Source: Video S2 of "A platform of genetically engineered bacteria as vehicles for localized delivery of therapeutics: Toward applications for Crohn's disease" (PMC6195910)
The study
The authors engineer E. coli to sense nitric oxide (NO), a marker of inflamed gut, and in response to make a therapeutic protein and to switch on swimming through the motility protein CheZ. Cells without CheZ tumble continuously.

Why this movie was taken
The paper says its online videos show samples of cells lacking hmp, the gene for an enzyme that removes NO. The file caption gives no details, so the exact strain (with or without cheZ or a NO-inducible cheZ plasmid) and whether this sample received the NO donor DPTA/NONOate (usually 50 µM) are unsure. Bright objects on the dark background are bacteria, probably fluorescent from eGFP made from plasmid pT5G. For motility videos, cells were resuspended in chemotaxis buffer. One grayscale panel, 87 frames; frame interval not stated. Scale bar 50 µm.

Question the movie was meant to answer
How do E. coli lacking hmp move, if at all, with or without exposure to NO?

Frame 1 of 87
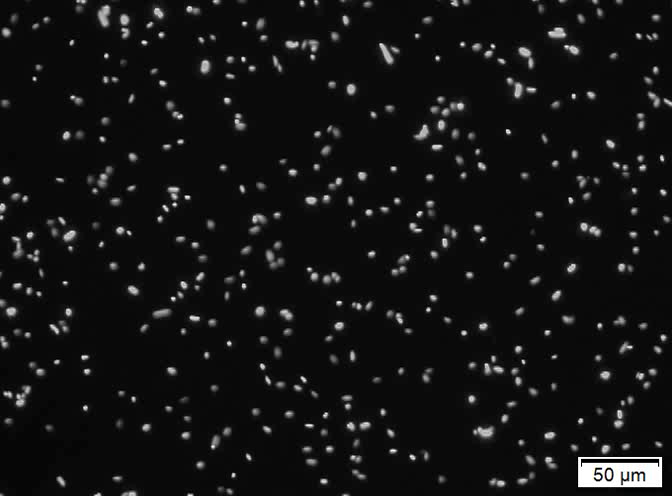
These E. coli swim by rotating flagella whose motors are driven by proton flow across the inner membrane. In wild-type cells, counterclockwise rotation bundles the filaments and the cell runs. Phosphorylated CheY binds the motor switch and favours clockwise rotation, so the bundle comes apart and the cell tumbles. CheZ removes that phosphate; without it CheY stays active and cells tumble almost constantly, turning in place with little net travel. Placing cheZ under NO control therefore makes NO a switch for running. Hmp, a flavohemoglobin, normally converts NO to nitrate, so cells lacking it should keep NO around longer. That could strengthen the sensor's response, but it could also expose respiration, and hence the motor's power supply, to more NO inhibition. The movie asks how such cells move.

At the start, several hundred cells lie scattered fairly evenly, mostly single, with some pairs, small groups and a few elongated cells that probably have delayed division. Their signal, probably eGFP, shows that most hold fluorescent protein but does not report CheZ or NO. Short rods sit beside rounder outlines, some of which may be cells seen end-on, and softer ones probably lie at other depths. One frame cannot separate running, tumbling and drifting cells; displacement over the next frames will.

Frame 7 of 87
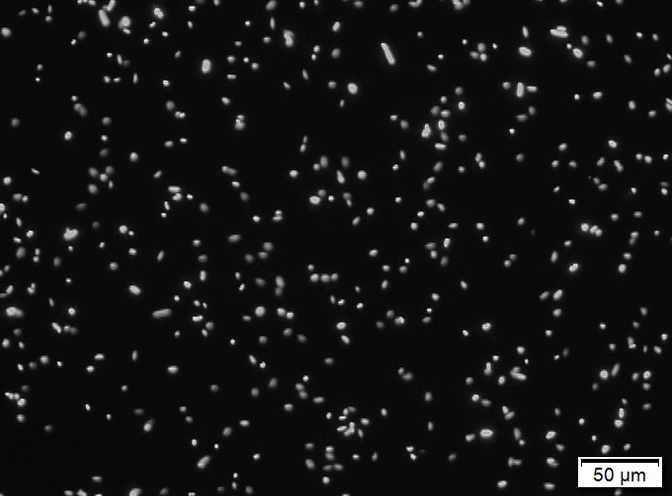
Many of these E. coli are swimming, and some hold a heading long enough to count as a run; roughly half the field moves this way. In the crowded lower-central region, one short rod advances almost straight past its neighbours by about 15–20 µm, in similar steps each frame. Nearby cells travel in other directions. The other half, including larger round cells and several long rods, do not swim: a few are fixed, but most creep about 1 µm toward the right together. That weak shared drift, probably fluid flow, is far too slow and uniform to explain the runs. The fixed cells may be stuck to the surface; the drifting ones probably lack working flagella or motors.

Sustained headings mean that the motors in the runners have proton-motive force and probably spin mostly counterclockwise, keeping the bundle together. Continuous tumbling would mainly turn a cell in place, so this fits functional CheZ in at least part of the population, but cannot say whether it is native or NO-induced. With no frame interval, swimming speed is unknown. Several short rods also converge on a bright pair at lower centre, probably by chance crossing rather than attraction.

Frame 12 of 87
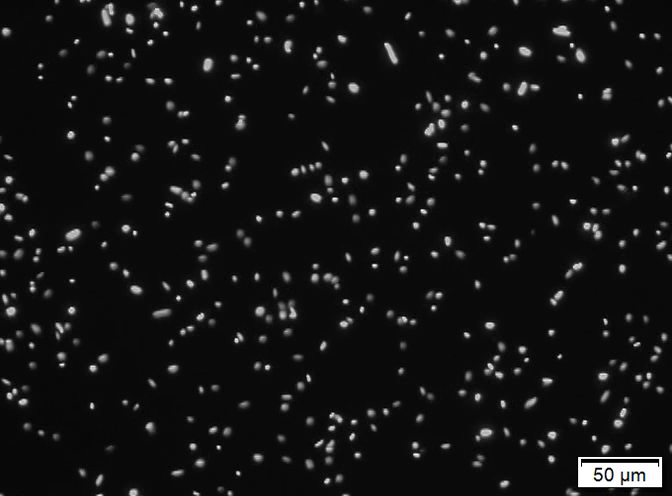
These E. coli keep switching neighbours by swimming independently. The knot of cells near the bottom, which looked like convergence, has now spread apart, supporting a chance crossing over attraction or clumping. Above and left of centre, one cell travels about 20 µm down and right while two that started beside it move up and left, as expected when each cell has its own motor-driven flagella.

One rod at lower centre travels roughly 15 µm, swinging its long axis as its path bends. This smooth turn keeps the cell moving, unlike a tumble; it could come from rotational diffusion or from swimming near glass, where flagella and body counter-rotate against the wall and curve the path.

All swimmers double their steps at the same two moments, and the drifting cells do too, so the recording probably skips images there; the cells are not pausing together. One long rod and a large round cell stay fixed, but most non-swimmers creep about 1 µm further the same way, so they are carried by the fluid and are not attached. Runs still point to working CheZ in the moving cells, but not to NO induction.

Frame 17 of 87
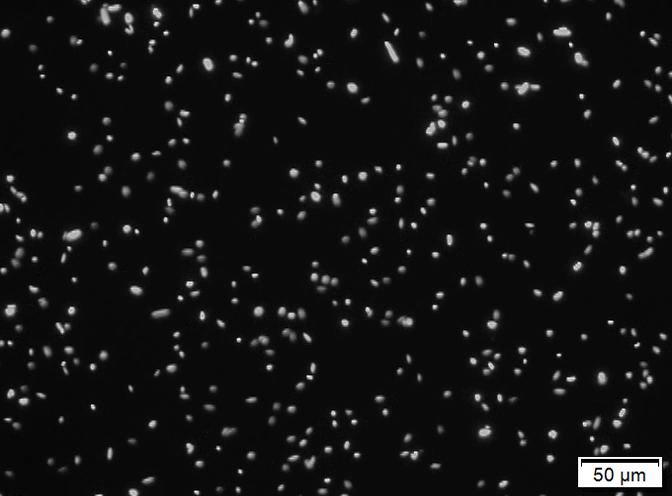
These E. coli are still running, and different cells cover different distances in the same time. From the crowded area below and left of centre, one rod travels about 24 µm down and right, while another further down goes about 15 µm down and left; the second is the rod whose path was bending earlier. Two softly focused cells move roughly 15 µm upward, so swimming is probably not confined to one plane; one overlaps a bright, nearly still cell without shifting it, probably at another depth. The spread may reflect differing flagellar number, motor speed or path tilt, which this movie cannot separate.

None of these tracked cells turns sharply, as expected where CheZ keeps CheY phosphate low, although a brief tumble could fall between frames. Nearby glass can also make tumbles rarer in ordinary E. coli (PMC5082759), so few tumbles alone do not prove high CheZ activity.

Some of the largest round and elongated cells remain fixed, but others, including the long rod at the top, have crept several micrometres since the start. Length alone is a poor explanation, since filamentous E. coli can swim in other work; adhesion suits the fixed cells, and missing flagella or lost motor power suits the drifting ones. NO exposure remains unresolved.

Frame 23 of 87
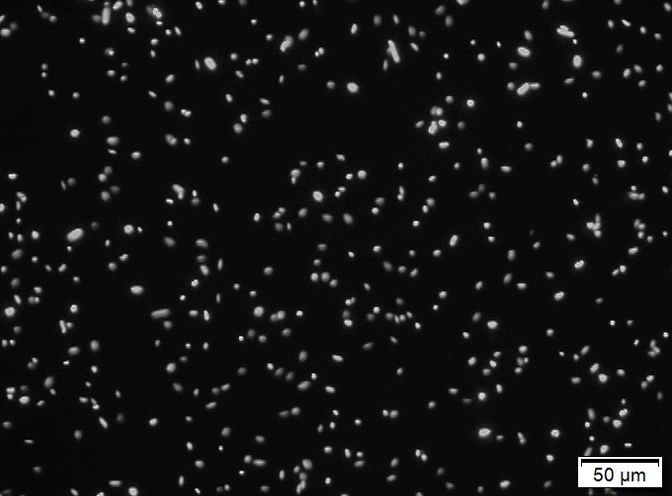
These E. coli keep running, and neighbours show that a change of heading need not be a tumble. From the crowded area just below and left of centre, one cell runs about 27 µm almost straight down, and a rod beside it covers about 24 µm down and right. A third rod, just below, travels about 18 µm while its path bends from downward to nearly rightward and its body turns to follow. It is the rod that bent leftward and then downward before, so it has now turned the same way, counterclockwise, for more than half a circle without stopping. Its flagellar bundle probably stays intact, and such persistence in one direction favours wall drag over rotational diffusion. Continuous CheY-driven tumbling would not give such paths, so working CheZ in these swimmers remains the best reading.

The large round cell nearby does not move. An elongated object near the upper right edge, which creeps with the other drifting cells, tilts by about 25°; since it is not held in place, thermal motion or gentle flow turning a free, non-swimming body is the simpler reading. None of this reveals whether NO was present.

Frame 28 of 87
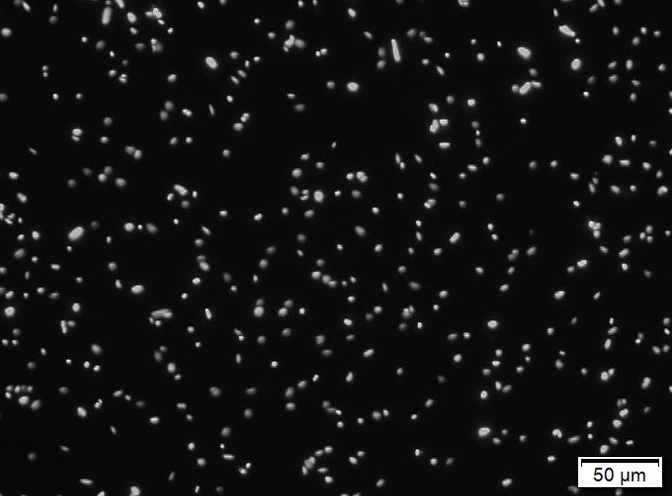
These E. coli keep running, and each holds its own pace. Below centre, a bright rod swims about 20 µm rightward while two softly focused cells cross the same area leftward, covering about 26 and 28 µm. One passes within roughly 5 µm of the rod, yet neither visibly turns or slows; their different focus suggests different depths, so this was probably not a close contact.

All three take longer steps at the same moments, strengthening the case for uneven frame timing, and the leftward cells remain faster throughout. That steady difference probably reflects flagellar number, motor speed or wall drag rather than interruption by tumbles. A fourth rod, right of centre, swims upward about 23 µm on a gentle arc, again without stopping.

A cluster of three cells near the centre and the large round cell above it barely shift, so the population still mixes runners with non-swimmers. Steady runs continue to fit low CheY phosphate, but do not show whether NO controls it.

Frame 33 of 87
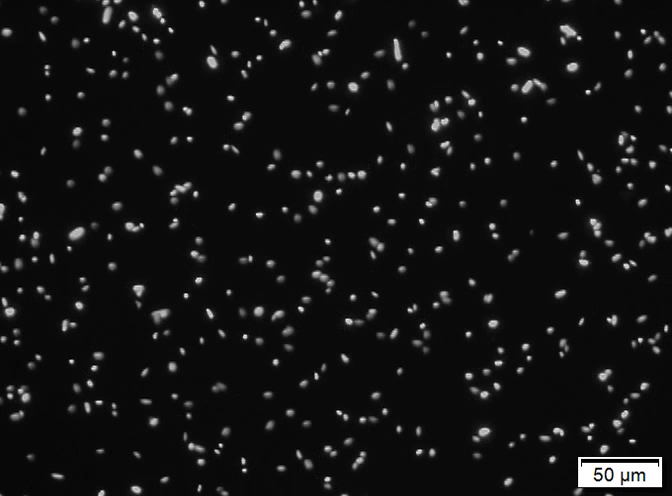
These E. coli keep running, and one rod closes a full circle, which favours wall drag over rotational diffusion as the cause of curved paths. Right of centre, one rod swims up and then left for about 20 µm net, its body turning from nearly vertical to nearly horizontal without a stop. Below centre, another bends from upward toward upper left over about 12 µm. This is the curving rod noted earlier: since frame 7 it has gone left, down, right and up and now heads upper left again, one counterclockwise loop roughly 20–25 µm across. Random diffusion should turn cells either way; counter-rotation of body and flagella near glass gives steady circles of one handedness, as described for E. coli beside solid surfaces (PMC4438609), with clockwise or counterclockwise depending on viewing side.

Two small cells that start side by side near the central three-cell cluster separate, travelling about 12 µm left and 16 µm right, again showing independent propulsion. The cluster and the large round cell barely shift within this interval. A closed circle needs sustained bundle rotation, so working CheZ still fits; NO exposure remains unknown.

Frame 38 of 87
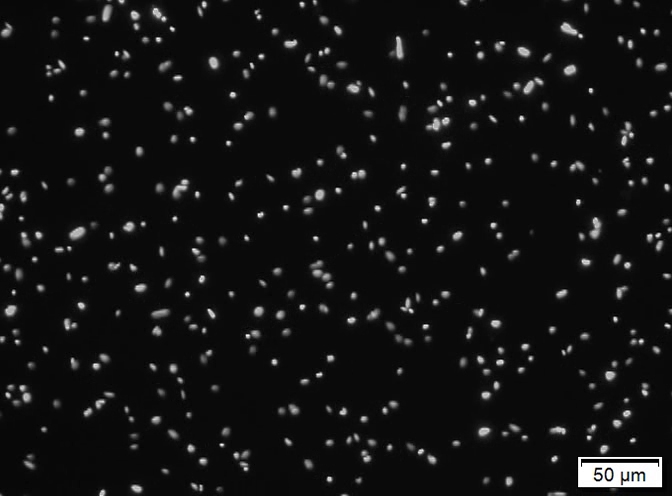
These E. coli are still running, and swimmers passing one another briefly imitate clumps and long cells. Above centre, two softly focused cells on opposite courses, one upward and one downward, meet and overlap, so they now look like one elongated cell. That is a crossing, not a filament, and a few of the elongated shapes mentioned earlier may have been overlaps too. At left of centre, a swimmer crosses a long rod and leaves it in place, so that rod is truly long and probably stuck.

Just left of the crossing pair, a rod runs about 25 µm up and left on a nearly straight line, while a slower cell below it covers about 14 µm and bends slightly left. The bend matches the counterclockwise turns seen before, but the straight run shows that wall drag does not steer every swimmer, probably because distance from the glass differs. Neither cell stops to reorient, as expected with low CheY phosphate; NO exposure remains unresolved.

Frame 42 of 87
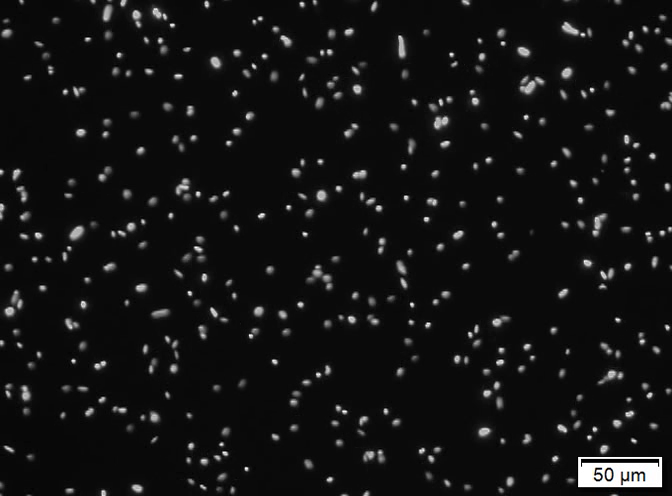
These E. coli keep running, and the two curve directions go with focus, so the single-handed turning suggested earlier does not hold for every cell. In the open area right of centre, an isolated short rod swims about 12 µm on a smooth arc, first up and left, then left, its body turning with it: counterclockwise, like the earlier cells. Above and to its right, a softly focused cell covers a similar distance but bends from downward to leftward, which is clockwise. Across the field, nearly all clearly bending soft cells turn clockwise in this interval, while most sharp ones turn counterclockwise. Soft cells probably swim near the opposite glass surface, where drag looks reversed from the same viewing side; rotational diffusion would not sort turns by depth.

Just right of that cell, a touching pair separates, one cell swimming about 12 µm up and left, the other about 10 µm down, so they were neighbours, not daughters still joined.

Both arcs proceed without a stop, still fitting low CheY phosphate, while nearby bright rods stay put.

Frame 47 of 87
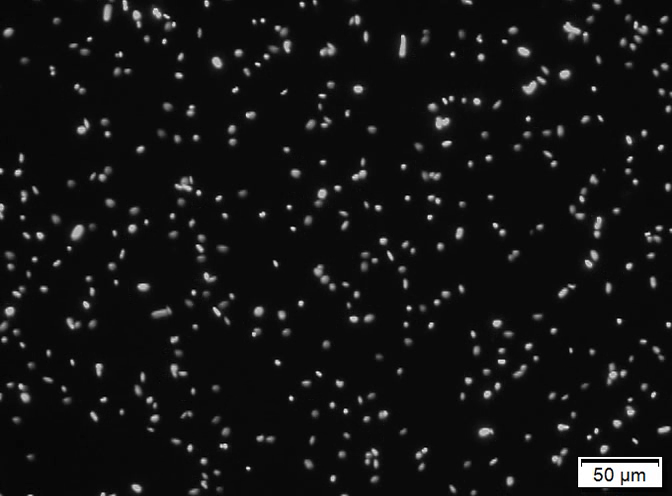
These E. coli keep running through close crossings without losing their headings. Above and left of centre, a sharply focused rod swims about 22 µm down and right while a broader, softly focused cell covers about 15 µm downward. Partway along they overlap into what looks like one long cell, then separate and keep moving in their own directions. Neither visibly stops or reorients, so the flagellar bundles probably stayed intact; the cells may have passed at different depths.

The rod's path bends slightly counterclockwise and the soft cell's slightly clockwise, as in the previous pair of arcs. These bends are small, but the pairing of focus with direction holds for most swimmers across the field, supporting swimming near opposite glass surfaces.

Just below, another pair separates, one cell heading left and the other up. A swimmer also crosses the central cluster from left to right, about 35 µm without slowing; it entered as an extra soft cell and leaves on the far side, while the three cluster cells hold their place beneath a large round cell that barely moves. The runners still show no obvious loss of motor power, but without frame timing this cannot exclude partial NO inhibition or show that NO was present.

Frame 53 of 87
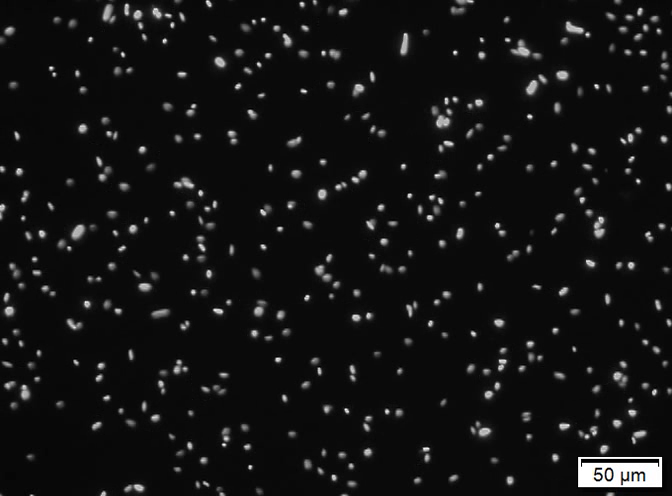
These E. coli keep running, but one cell turns without travelling. Below and left of centre, a short rod swings its long axis by roughly 40°, from diagonal to nearly horizontal, while moving only about 1 µm. It is probably not attached: since the start it has crept about 15 µm with the other drifting cells and has turned in both directions. Thermal motion or weak flow turning a free cell that does not swim is therefore likelier than a motor held at one point, and nothing here suggests tumbling. The cell that started at its lower end swims about 27 µm right and down, past a bright stationary cell.

Just above, two swimmers travel on opposite arcs: a sharp rod leaves a stationary cell and bends counterclockwise from right to up over about 22 µm, and a soft cell bends clockwise over about 25 µm. This third opposite-handed pair strengthens the idea of two glass surfaces. To their left, a swimmer leaves the end of a long rod, so the rod's uneven tip was overlap, not division. NO exposure remains unresolved.

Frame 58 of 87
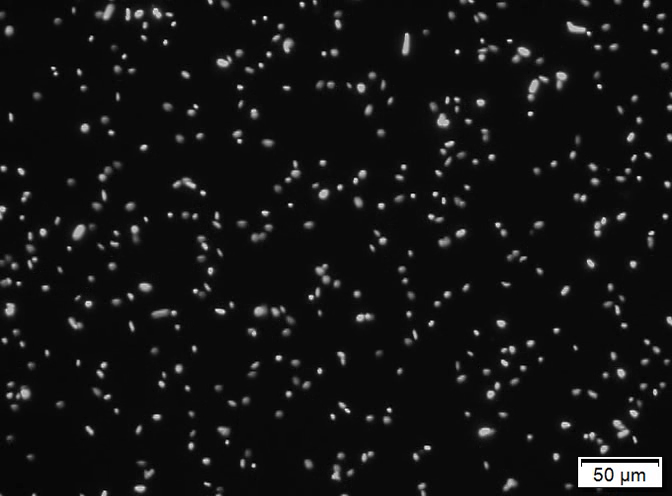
These E. coli keep running, and the sense of each curve still goes with focus, which strengthens the two-surface explanation. Just left of and below centre, a sharp rod swims about 19 µm, turning from rightward to upward; another runs about 18 µm, bending from upward to upper left; a third covers about 22 µm downward across the central cluster. All three bend counterclockwise. Two softly focused cells nearby, covering about 20 and 23 µm, bend slightly clockwise. Body and flagella counter-rotate in the same sense in every cell, so drag at opposite glass surfaces would give opposite curves, probably with the focal plane nearer one surface. Rotational diffusion would not be expected to sort the turns this way, and the wider field agrees: about two thirds of clearly bending sharp cells turn counterclockwise here, and most soft ones clockwise.

One soft cell ends over a large round cell, which only looks enlarged; the cluster also holds its place as the rod passes. No tracked swimmer visibly stops to reorient, so low CheY phosphate still fits, while NO exposure remains unknown.

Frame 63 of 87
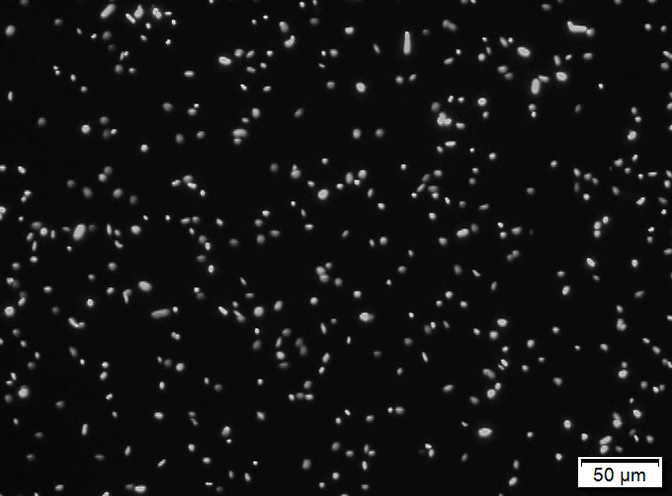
These E. coli keep running, and one curve breaks the link between focus and turning direction. Right of the central cluster, a small, sharply focused cell leaves a stationary neighbour and swims about 10 µm, bending from down-left to up-left, which is clockwise. It is in a minority: across the field about three quarters of clearly bending sharp cells turn counterclockwise in this interval, and nearly all soft ones clockwise. The link is therefore a strong tendency, with single cells still deflected by rotational diffusion or a change of depth.

Other paths keep the pattern. A softly focused cell to its right covers about 24 µm and bends slightly clockwise, while a rod leaving the cluster's lower side swims about 22 µm and bends slightly counterclockwise. Below them, an overlapping pair separates, one cell heading up and the other left and down.

The enlarged round cell has regained its usual outline after its visitor left, confirming overlap rather than growth. Toward the upper right, a large oval cell that had wandered nearly 20 µm, against the common drift, is now at rest, so it has probably attached. The tracked swimmers still make no abrupt reversals, consistent with low CheY phosphate; NO exposure remains unresolved.

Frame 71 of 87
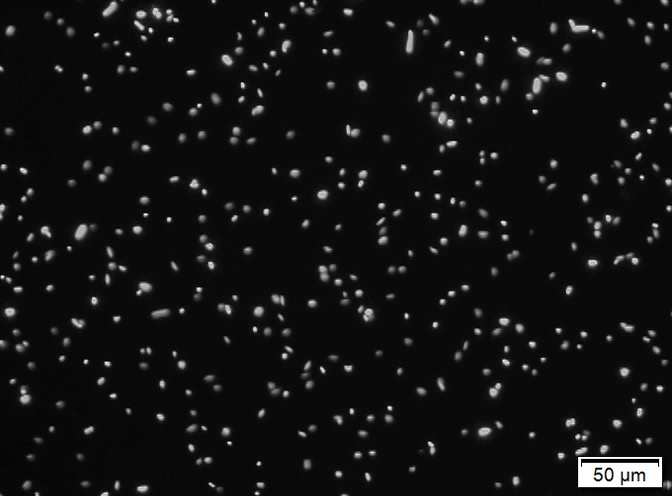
These E. coli keep running, while one non-swimmer turns as it drifts. Right of centre, a large oval cell swings about 50–60° from nearly horizontal to nearly vertical, counterclockwise, while shifting little. It is probably not attached: since the start it has crept about 12 µm with the other drifting cells, and its axis has swung both clockwise and counterclockwise. That wandering suits thermal motion or weak flow acting on a free cell better than a motor held at one point, which should turn it persistently, and erratic CheY-driven tumbling fits poorly.

Below it, a small rod swims about 30 µm up and left on a nearly straight path, so its bundle probably stays together throughout. Farther down, a soft cell catches a slower sharp rod from behind as both head downward, and they now overlap as one apparent long cell. Similar headings with different paces again show independent propulsion rather than shared flow. The central three-cell cluster keeps together over this interval. Runs still fit low CheY phosphate; NO exposure remains unresolved.

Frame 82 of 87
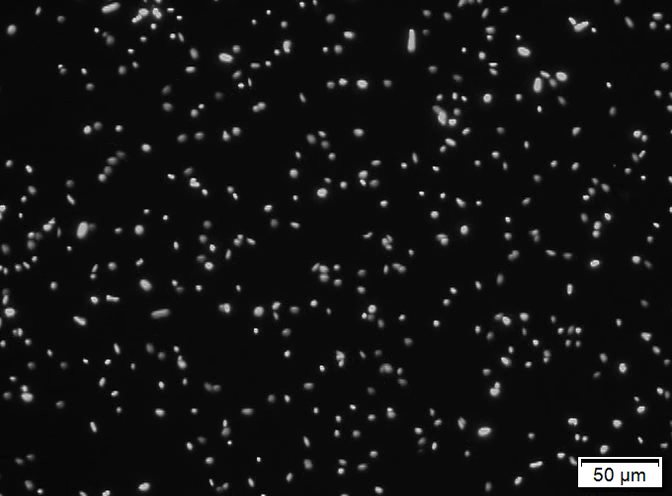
These E. coli keep running, and one cell makes a tight turn without an obvious tumble. Just below centre, a bright cell first moves right, then up, then left, following roughly 20 µm of path but ending only about 9 µm from its start. Its body turns with the path, so its flagellar bundle probably stays together. Followed back through the movie, it is probably the same rod that circled here earlier: this is part of at least its third counterclockwise loop, with a radius of about 10 µm. Repeated circles in one sense fit swimming beside glass far better than tumbling. Another cell overlaps it near the start of the turn, so a brief partial tumble there cannot be excluded. Small net displacement alone therefore cannot identify continuous tumbling.

Below it, a soft cell swims nearly straight for about 27 µm up and left. The catching pair described previously separates, the soft cell overtaking toward lower left and the sharp rod bending toward lower right. They had only overlapped, and their opposite curves again support two glass surfaces.

The central cluster and large round cell move little in this interval, though both have crept since the start. Persistent swimming still fits low CheY phosphate in the runners, with NO exposure unresolved.

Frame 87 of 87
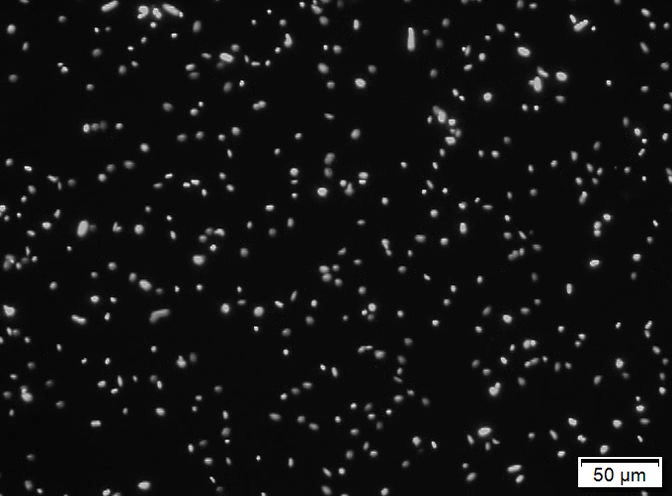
These E. coli end the movie still swimming, with no clear sign that their motors have lost power: about half the field still swims, and the typical step stays within about 10% of that at the start. Right of and below centre, a soft cell swims about 21 µm down, curving slightly left, and another above it covers about 20 µm leftward, curving slightly up. Both bends are clockwise, as in most earlier soft cells, while a rod above them runs about 19 µm down and right, nearly straight. All three lengthen and shorten their steps together, again fitting uneven frame timing. Just right of centre, a touching pair comes apart as one cell swims off about 15 µm and the other stays.

A long, stuck rod at lower left now looks bent, probably because a swimmer overlaps its end. The central cluster and large round cell are nearly still here, as the shared drift has weakened, but the round cell lies about 9 µm from where it began.

Across the movie, many cells lacking hmp run smoothly, which continuous tumbling without CheZ would not explain. Whether that CheZ is native or NO-induced, and whether losing hmp matters, needs the strain, a known NO treatment and a matched control.

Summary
E. coli swim by rotating flagella. When CheZ strips phosphate from CheY, motors mostly spin counterclockwise, the filaments bundle and the cell runs; without CheZ, cells tumble almost constantly. Frame timing is unknown and uneven: all swimmers' steps double together at about a third of transitions, probably where images were skipped.

About half the cells swam, from frames 1–7 to 82–87, in independent runs of about 10–30 µm within five to ten frames, with typical steps within about 10% throughout. Many curved smoothly. One rod below centre swam more than three counterclockwise loops about 20 µm across, including the tight turn at 71–82. Crossings briefly mimicked clumps or long cells (33–47).

The other half did not swim. A few stayed fixed, but most crept together, typically 13 µm over the movie, more than twenty times slower than the runs. The tilting elongated object, the turning short rod, the large oval and the central round cell all drifted, so they were free and probably turned by thermal motion or weak flow.

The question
The movie answers this partly. About half of the E. coli in this sample, which the paper indicates lacks hmp, swim in smooth, independent runs. Frames 1–7, 17–33 and 82–87 show this best. Neighbours run in different directions, so drift cannot explain it, and continuous tumbling without CheZ fits poorly. Working CheZ in the runners is therefore likely, though not measured; nearby glass can also make tumbles rarer (PMC5082759).

The paper's other three movies look different: almost no cells move this fast in two of them, and in the third the moving cells follow much less straight paths. Their strains, treatments and frame intervals are also unstated to me, so they are not matched controls. The movie cannot show what NO does, and the fluorescence does not report CheZ. Speeds and brief tumbles remain unresolved.

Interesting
First, non-swimmers form two groups, fixed and drifting (frames 1, 23, 42, 58, 87). Of those followed almost throughout, about one in eight moved less than 2 µm, while about four in five moved over 4 µm, nearly all the same way. Weak flow is the likely cause, since the fixed cells rule out stage drift. One large oval wandered nearly 20 µm against the drift and came to rest by about frame 58, probably attaching. Flagellar staining with a membrane-potential dye, in a sealed flow-free chamber, would test which cells lack flagella or power.

Second, large cells rarely swim. About a quarter of the followed non-swimmers were large and bright, against about 1% of swimmers. Plasmid burden, delayed division or stress might both enlarge cells and impair motility. Confidence in the association is fairly high, in its cause low. Measuring cell length, eGFP and speed together, with and without plasmid, would test it.

Third, curve direction follows focus throughout. Among clearly curving swimmers, the softest-focused quarter turned clockwise in about nine of ten cases and the sharpest quarter counterclockwise in nearly all. E. coli circle with one handedness beside a solid surface (PMC4438609), so swimmers near opposite glass surfaces would look opposite from one side. Confidence is now fairly high. Three-dimensional tracking at both surfaces and mid-chamber should show opposite curvature at the walls and little between them.

